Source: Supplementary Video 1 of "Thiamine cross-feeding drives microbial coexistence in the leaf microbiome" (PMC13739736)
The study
The authors survey the microbes of wild Arabidopsis thaliana leaves across Europe, then study in the laboratory how two of them affect each other: Albugo laibachii, an oomycete that can grow only on living plants and releases swimming zoospores, and the yeast Dioszegia hungarica.

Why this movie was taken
To watch the two organisms together directly, without a plant. Cells of D. hungarica strain EY from a fresh agar plate were streaked on a glass slide, and hatched A. laibachii zoospores in water were dropped on top. Tape raised the cover slip to leave room for swimming. This movie shows a dense yeast population with a few zoospores. It is transmitted-light microscopy (×40 or ×64 lens), with no fluorescent marker, one panel and no labels on the cells. Frames are stated to be 0.167 s apart, played 10 times faster at 60 frames per second; the file seems to repeat frames, so its total real duration is unsure. No clock is printed. Scale bar (black, lower right) 5 µm.

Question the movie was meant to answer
How do the zoospores move when yeast cells are around them?

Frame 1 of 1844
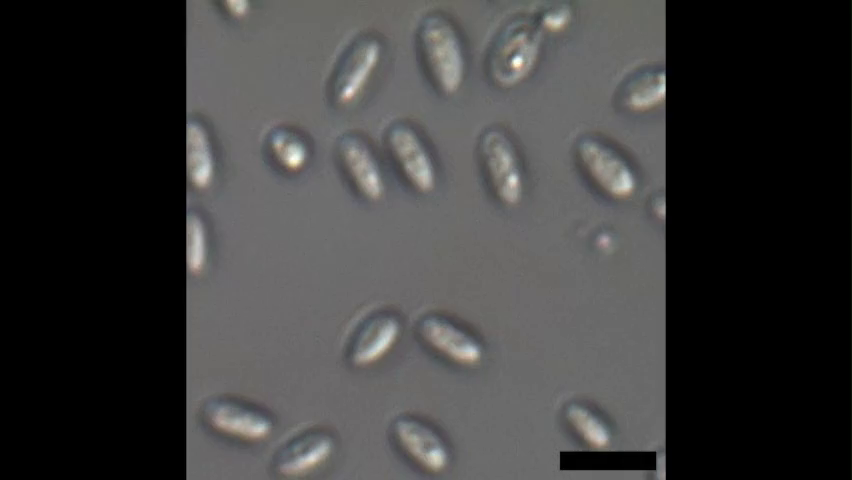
Two leaf microbes meet here without their host. *Dioszegia hungarica* is a basidiomycete yeast that multiplies by budding and cannot swim, so its cells should shift only by drift, Brownian jostling or being pushed. *Albugo laibachii* zoospores, as known from oomycetes generally, are wall-less cells driven by two unlike flagella, one pulling and one trailing, until they settle and build a wall. The experiment asks whether nearby yeast changes their path, speed or duration of swimming, by contact, by released or surface molecules, or simply as obstacles.

At the start, the yeast forms a scattered layer of smooth, walled ellipsoids, mostly separated by open water. One pear-shaped cell with a large internal compartment has a small body at its narrow end, probably a bud, which in this genus forms at the pole (PMC10858432). The compact round cell among the ellipsoids is probably a yeast standing on end.

The presumed zoospore is the small refractile body, about 1 µm across, in open water beside the upper yeasts: the authors' companion movies describe just such a body as a hatched zoospore. The identity is not secure, because better-known *Phytophthora* zoospores are about 10 µm (PMC9068220), and no flagella are resolved here. A fainter, smaller speck lies next to it.

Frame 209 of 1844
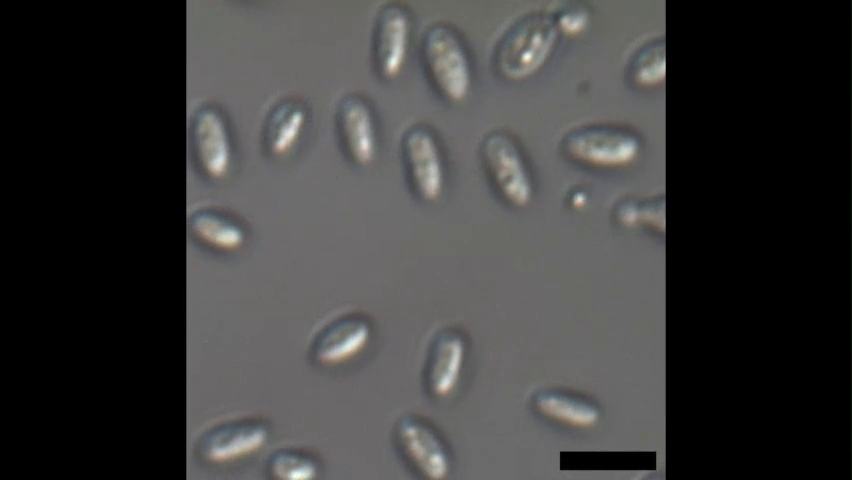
The presumed zoospore meets its first yeast and leaves it again without a directed run. It drifts against the knob of a yeast at the edge within about 20 frames, touches it on and off, hovers beside it, then moves off toward the upper side cells, ending 2–3 µm from its start. Its steps keep reversing, which fits thermal motion. An actively swimming *Phytophthora* zoospore covers around 100 µm per second (PMC11554144), so this body is either not swimming or is no zoospore.

The yeasts are turned and nudged by thermal motion. Neighbouring cells rotate in different directions and shift by about half a cell length or less, with no shared flow, as expected for free, non-motile cells about 4 µm long. The compact round cell tips over to show an ellipsoid profile, so it was a yeast seen nearly end-on, not a cyst.

Two nearly touching yeasts below the open water separate, so they were not firmly stuck. The pear-shaped cell and its small partner instead shift together with their junction kept, which strengthens the bud reading. The second, smaller speck wanders past the upper side yeasts, brightening and darkening with focus; it could be another released body, a bacterium or debris.

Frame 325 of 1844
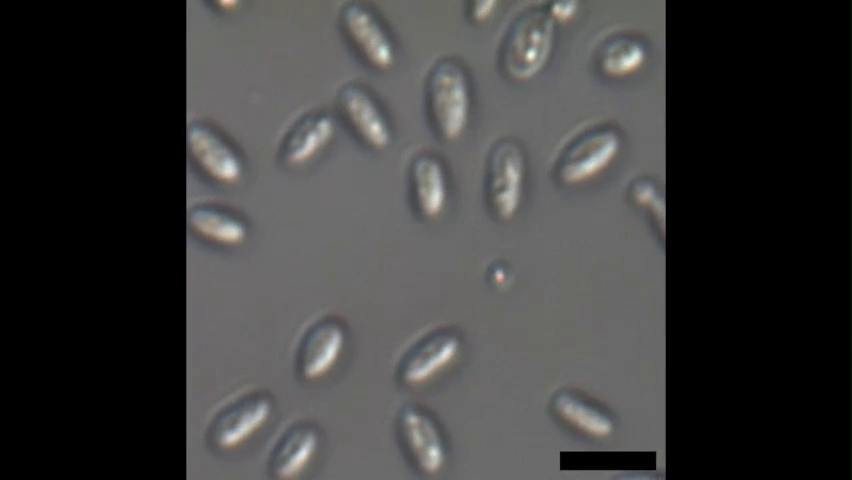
The presumed zoospore makes its longest excursion so far, and it still does not swim steadily. It leaves the upper side yeasts and wanders about 6 µm into open water, twice backing up on the way and drifting in and out of focus. No step continues the one before it for long, so thermal motion explains the path best: a body about 1 µm across meets less drag than a 4 µm yeast and should diffuse faster. Flagellar swimming would normally keep a heading between turns. That leaves a zoospore that has lost its motility, or a droplet, debris or a bacterium that resembles one.

The yeasts turn in different directions and shift by up to about 2 µm. Two on one side of the upper group drift nearly into contact, as do two below the open water, but earlier separations suggest such meetings need not mean adhesion. The knobbed pair at the edge swings with its narrow junction intact, supporting a bud still attached to its mother. No growth is visible. The second, smaller speck fades from view early, probably by leaving focus.

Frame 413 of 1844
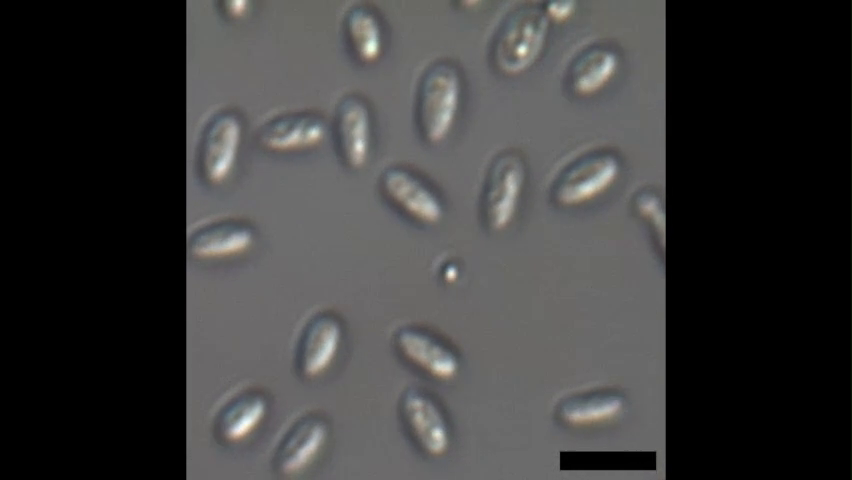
The presumed zoospore stays in open water, about 2–3 µm from the nearest yeast, and moves no more purposefully there than beside the cells. It travels about 2.5 µm, mostly one way but with sideways jitter. The yeasts share no such drift, so diffusion is likelier than flow. That it does not run even away from yeast argues that contact with a cell is not what keeps it slow at this moment, although dissolved yeast products could reach it here.

The yeasts are still moving passively. Their turning fits thermal rotation well: one cell below the open water swings through about 70° while its close neighbour hardly turns, and the lone cell to the side rocks back and forth before ending tilted the other way. Thermal motion should turn a 4 µm ellipsoid in water by tens of degrees over the roughly 15 s or less that this interval lasts, so no active process is needed.

The nearly touching pair in the upper group stays close, but each cell reorients separately and the gap opens and narrows, so they are not rigidly bound. Both probable mother-bud pairs keep their junctions.

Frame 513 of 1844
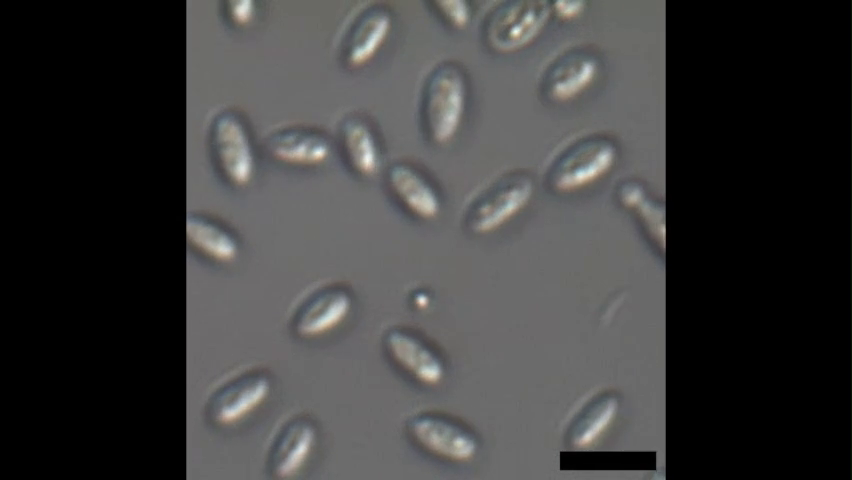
The presumed zoospore meets another yeast and is not held. It goes about 2 µm toward a cell below the open water, comes close to its tip near the middle of the interval, then retreats quickly and moves sideways. This reversal favours diffusion over steady swimming; it could also be read as a swimmer turning back from an obstacle, but the body shows no sustained run before or after.

The yeasts continue to diffuse, and their brief encounters still do not bind them. The close pair below the open water separates again, with each cell turning independently, while one upper cell swings close to its neighbour's tip and then eases slightly away. The edge cell tips through roughly 50°, consistent with thermal rotation. The budded cell at the opposite edge keeps its narrow neck, as expected for a bud still attached to its mother.

A faint, slender body about 2 µm long comes into view in open water. It could be a bacterium, a detached flagellum fragment or debris; it is far too slight for a zoospore body.

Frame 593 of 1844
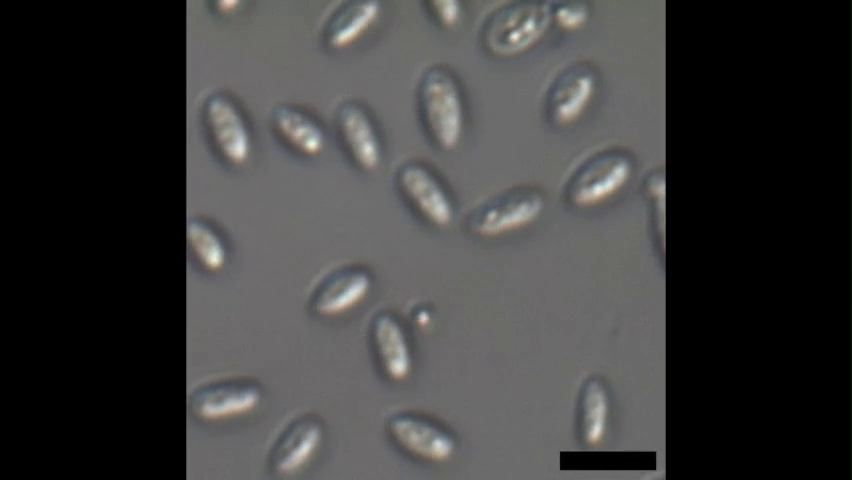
The presumed zoospore now touches the yeast surface directly, and it meets the cell without clearly binding. It reaches the tip of the yeast below the open water, lingers there through the middle of the interval, then shifts round to the cell's flank, where a narrow gap opens while the yeast turns through about 30°. A firmly stuck body should have kept its place on the turning cell. A brief, weak attraction is possible, but slower diffusion beside a wall could also make it linger. A settling zoospore would be expected to stop and adhere; this one does neither here.

The yeasts still move only passively. In the upper group, one cell nearly touches its neighbour, then separates and tips partly out of the plane, while two others drift nearly tip to tip. The knobbed edge cell swings as a unit, and both probable buds stay joined.

The slender body dims, partly reappears and is nearly lost, probably tumbling or moving out of focus, so its identity remains open.

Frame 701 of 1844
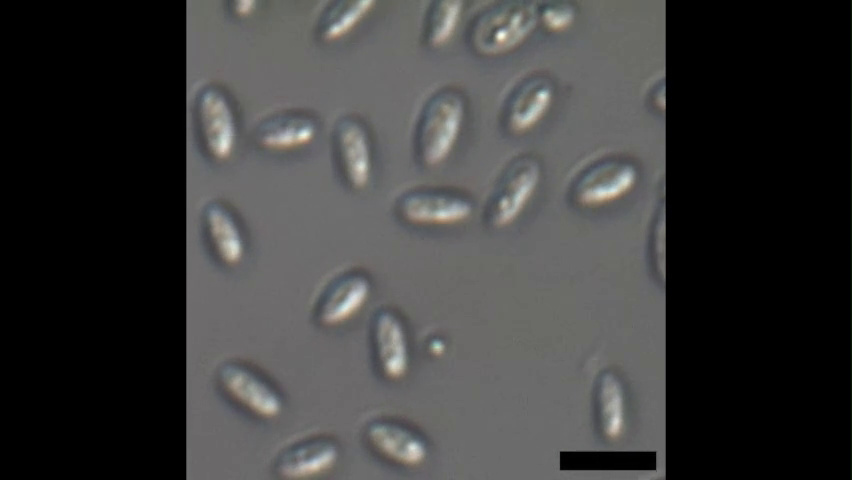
The presumed zoospore shows more firmly that it is not bound to the yeast. It touches the flank, moves into open water, comes back near the lower tip, then leaves again. Repeated return is expected of a diffusing body, which tends to revisit a nearby surface before it wanders off; a short-lived attraction is possible but not needed. Nothing in the path looks like a run along the cell or a flight from it.

The yeasts remain passive. The two central cells, nearly tip to tip before, each turn by roughly 40° in opposite senses without locking together, and another upper cell nearly meets its neighbour, then draws away. The lone cell at the side briefly looks short and round, then long again, so it tipped toward end-on and back. The mother-bud pair at the top keeps its junction.

A faint, curved body appears beside the lower yeast, probably the slender one seen earlier; a bacterium, debris or shed flagellum remain possible. A second, smaller dark speck, well under 1 µm, comes into focus late near the upper side cells.

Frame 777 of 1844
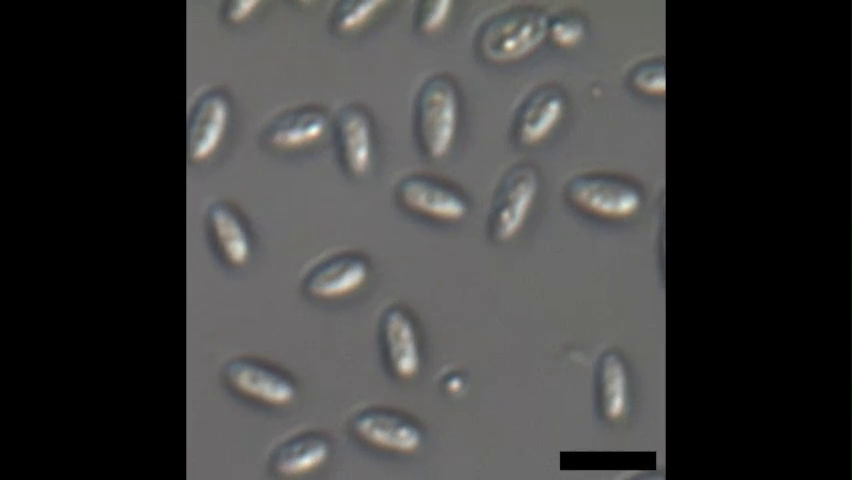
The presumed zoospore drifts about 2 µm along and away from the yeast it had been visiting, without carrying or pulling it, again suggesting no lasting bond. The smaller speck near the upper side cells moves about 2–3 µm toward the lower one, then turns back. The yeasts shift by about 1 µm or less, in different directions. Faster wandering of smaller bodies is what diffusion predicts, so size alone can account for the difference in mobility between the yeasts and the presumed zoospore, with no need for flagella. The speck may be a bacterium, debris or a smaller released body.

Of the two central yeasts, one tips by about 20° and the gap between them widens; two upper-left cells instead come almost into contact. The mother-bud pair moves fully into view with its neck intact.

The slender body turns from upright to oblique and fades between sightings, consistent with tumbling in and out of focus. It leaves and regains the yeast's side without clear attachment.

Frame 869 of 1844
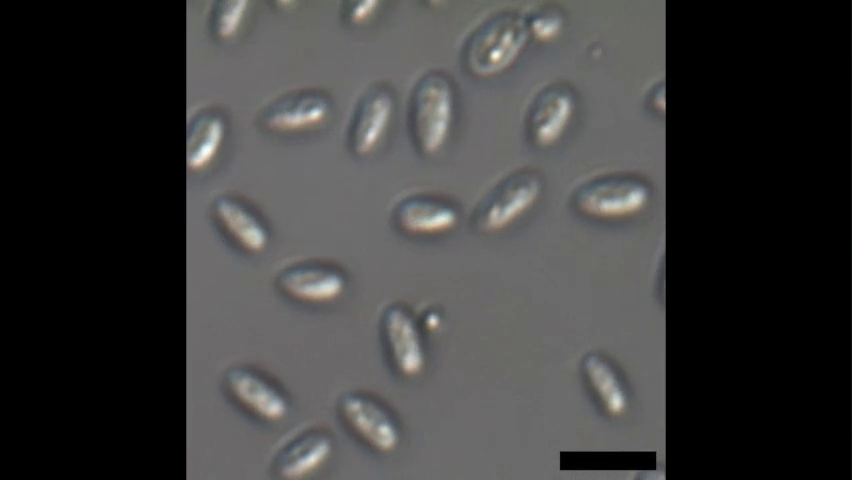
The presumed zoospore returns to its yeast near the lower tip, lingers along the flank, moves off by more than 1 µm, then reaches the upper flank about 3 µm away. Sampling different sites argues against a fixed binding patch on the wall, although repeated weak attraction remains possible.

The yeasts keep exchanging neighbours without sticking, as expected when thermal motion alone brings walled cells together. The upper pair that had almost touched separates early; one partner then turns through about 35° and ends close to the larger cell on its other side. Of the two central yeasts, one briefly foreshortens as it tips out of the plane, then lies flat and nearly meets its neighbour tip to tip before a small gap reopens. The mother and bud turn together, their junction intact.

The slender body moves about 2 µm away from the neighbouring yeast, changing angle, then is lost from view, so it was not anchored there. The smaller speck stays near the upper side cells, going in and out of focus. A larger outline at the edge is too incomplete to identify, but it shifts only slowly.

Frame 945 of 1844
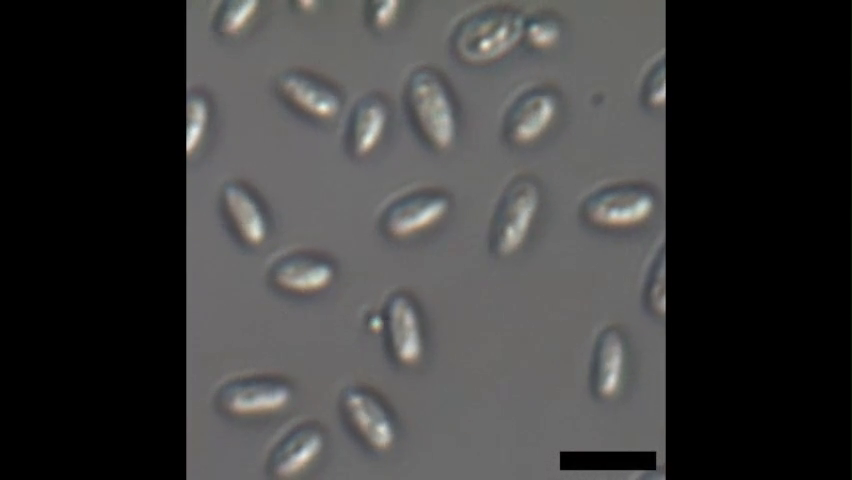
The presumed zoospore stays at the tip of its yeast for most of the interval, and it still does not fix to one spot. It leaves the upper flank, passes beyond the tip, then slides close along the opposite flank, dimming as it changes focus, while the yeast barely turns. Contact of about 90 frames could suggest a weak, sliding attraction. However, a random walker taking steps of this size among yeasts this crowded would often stay near a surface as long, so attraction is not needed.

The yeasts remain passive and unbound. The two central cells separate to about 2 µm, each rotating on its own. An upper cell first tilts one way, then swings back through about 50° and approaches its neighbour, a reversal typical of thermal rotation. Mother and bud reorient together, keeping their neck.

The smaller speck drifts from the upper side yeasts into open water. The larger outline at the edge now shows a smooth border and granular contents, so it is probably another yeast drifting in.

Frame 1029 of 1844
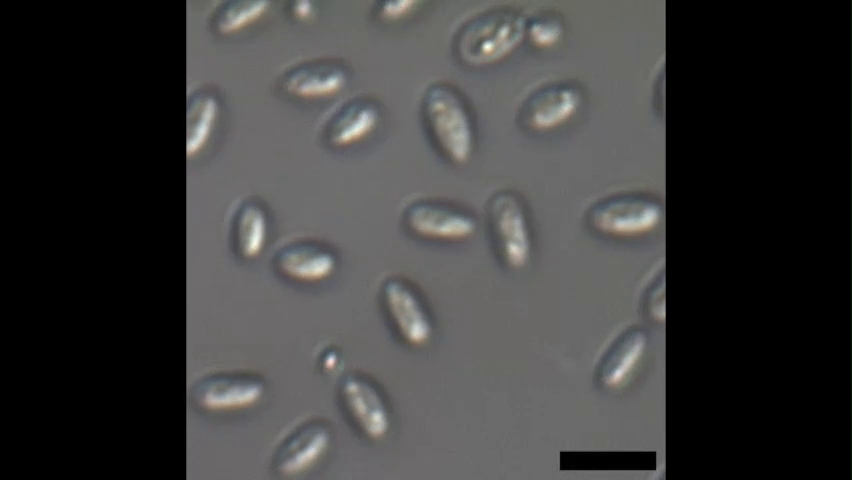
The presumed zoospore now leaves the yeast it had been visiting, so that long stay was not attachment. It steps away from the flank, backs up briefly, then crosses to the tip of a neighbouring yeast about 3 µm from its start. It hovers there, nearly touching, before a small gap reopens. This halting path between cells fits diffusion with chance encounters, though fleeting attraction to yeast surfaces cannot be ruled out.

The smaller dark speck in open water shifts by about 3 µm early on and is then lost, probably by leaving focus.

The yeasts remain passive. The two central cells rotate by roughly 30–35° and close their gap almost to contact, tip to flank, but a narrow space remains at the end. In the upper group, one cell swings through about 60°, then partly back, while its neighbour turns separately. Mother and bud keep their junction, with no visible bud growth.

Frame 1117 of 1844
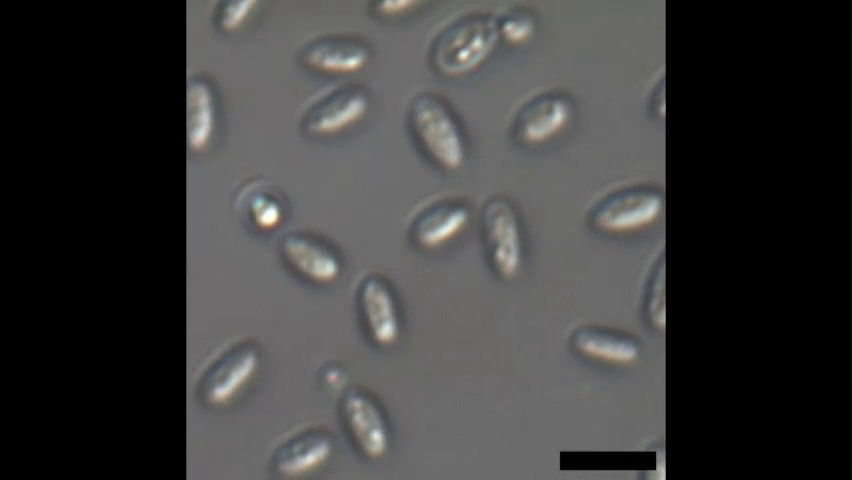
Thermal rotation now stands one yeast on end. The lone side cell shortens progressively, then stays compact and bright with a defocused halo, as expected when most of an ellipsoid's length lies along the viewing axis. Because its long profile shrinks continuously, it is a tipped yeast, not a newly arrived zoospore or a cyst.

The presumed zoospore moves around the tip of its second yeast: it opens a gap of about 1.5 µm, crosses to the other side almost in contact, then returns and dims as it leaves focus. Staying near the tip without holding one site again allows weak attraction, but diffusion suffices.

The yeasts still make only loose contacts. One near the edge swings through roughly 70° and withdraws from the neighbour it had nearly touched, while one central cell turns about 40° with a narrow gap remaining. Mother and bud shift together, neck intact. A partial outline enters at the edge, unidentified.

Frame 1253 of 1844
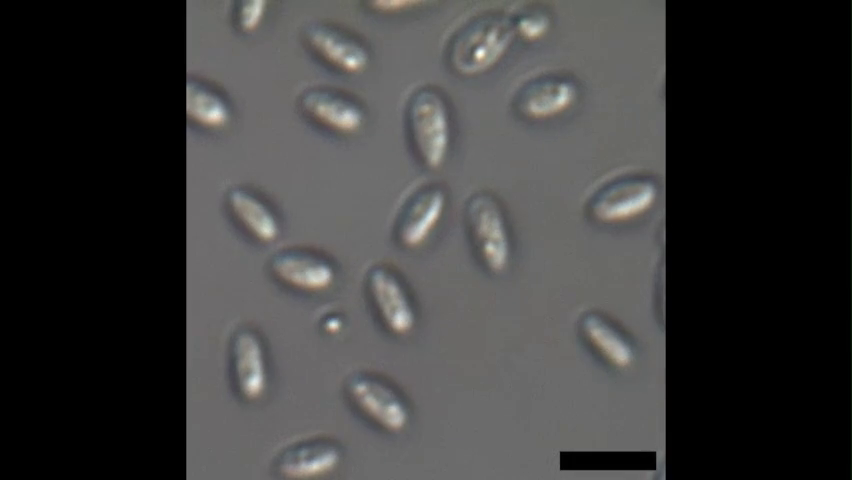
Thermal rotation lays the upright yeast flat again, so standing on end was a passing orientation and not attachment by one pole. The cell lengthens at first, shortens again midway, then regains its full ellipsoid profile. This back-and-forth fits random tipping and confirms that it was neither a cyst nor a zoospore.

The presumed zoospore leaves its second yeast, returns to focus in open water and meets the first yeast again, pausing beside its flank before a gap of more than 1 µm reopens. Revisiting a cell it had left earlier is what a random walk among a few obstacles predicts; it is not evidence that the body recognises that cell, although brief, weak attraction to yeast walls remains possible.

The yeasts still meet without binding. Two side cells almost touch early and part, while a central cell rocks through about 35° and ends nearly tip to tip with the cell above. A cell near the edge turns by roughly 45°, mostly late, while its neighbours barely rotate, which argues against flow. Mother and bud keep their neck.

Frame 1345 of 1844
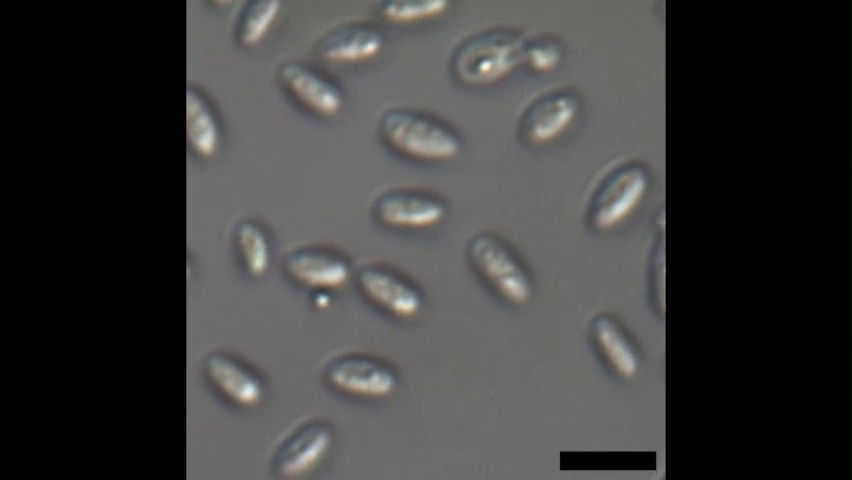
The presumed zoospore reaches a third yeast and makes its closest contact so far. It meets the tip early and overlaps it through the middle of the interval, following the tip while the cell turns through nearly 30°. When the yeast swings back, the body is no longer carried with it and ends beneath the flank with a narrow gap. Riding along for part of the turn keeps weak, reversible attraction possible; the release shows that no firm bond formed. Slowed diffusion next to a wall could look the same.

That yeast and its two neighbours briefly line up almost tip to tip, then one neighbour shortens, turns steeply and draws away, so they did not lock into a chain. The other stays nearly in contact.

The two central cells reorient at different times: the lower swings through about 65° early, foreshortening as it tips, and the upper turns by about 50–60° late. This timing favours independent thermal rotation over flow. Mother and bud turn together, neck intact.

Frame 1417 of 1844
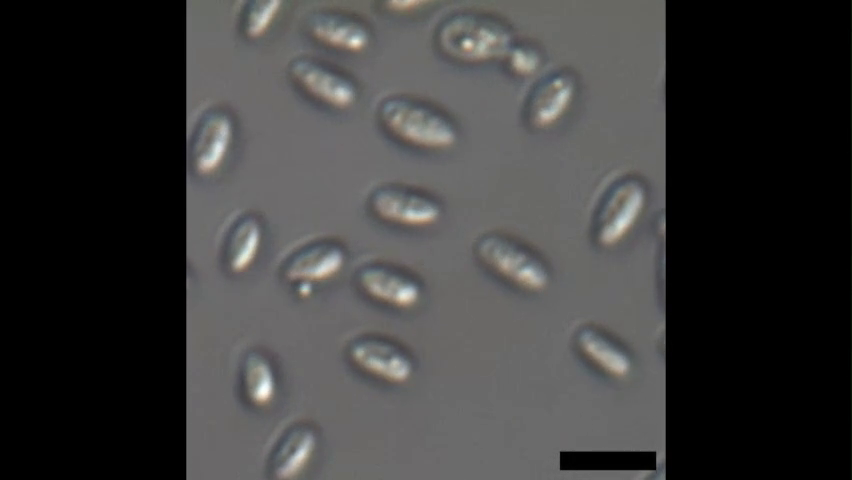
The presumed zoospore leaves its third yeast and soon returns, so whatever brings it back is still not a lasting bond. It moves into open water, opening a gap of about 1 µm by mid-interval, then comes back late, almost touching the flank near the opposite end of the cell. Meanwhile the yeast turns by about 30°. An adhering body could not have opened that gap. Diffusion beside a wall predicts such returns, although weak attraction remains possible.

The yeasts continue to rotate independently. One central cell tilts by about 25° and swings back late, while the cell beside it flattens early by roughly 30°, then partly reverses. Another near the edge shortens as it tips out of the plane.

The mother and bud swing through about 30° as a unit, neck intact, and the bud comes close to a neighbouring yeast; that gap persists, so attachment is not shown.

A faint, slender trace appears briefly in open water, too weak to identify.

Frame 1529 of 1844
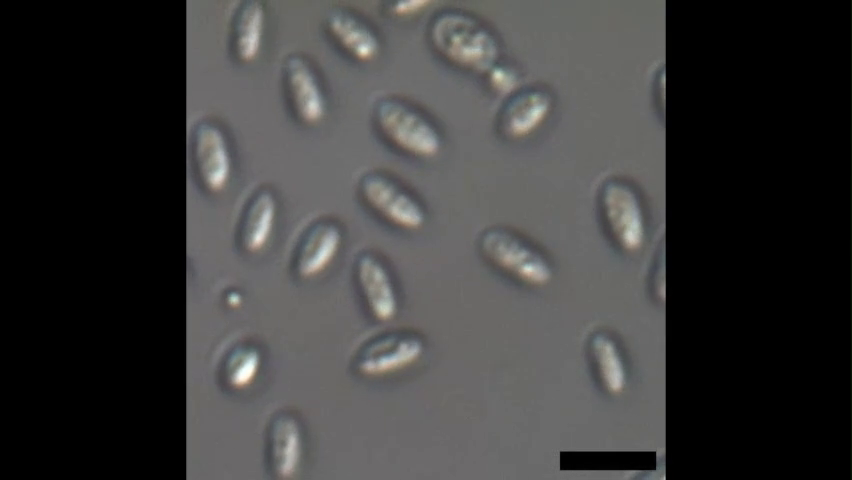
The presumed zoospore leaves its third yeast, again without lasting attachment. It drops about 1 µm from the flank early, returns almost to the cell's tip, then moves off, hovers, and ends in open water roughly 3 µm away. One return before escape fits diffusion near a surface; fleeting attraction remains possible but is not needed. Even once free, it does not swim off but keeps stepping back and forth.

The yeasts still turn by thermal motion. The edge cells on both sides swing through about 40° in one sense, while an upper-group cell turns by a similar amount in the other sense after first tilting briefly the opposite way, so a shared flow is unlikely. The lower side cell becomes compact near the end, having tipped toward end-on. Two central cells reorient separately and finish nearly tip to flank.

Mother and bud keep their junction while swinging late by about 20°. The neighbouring yeast, which had drawn away, now comes back almost against the bud, so their earlier closeness was not binding.

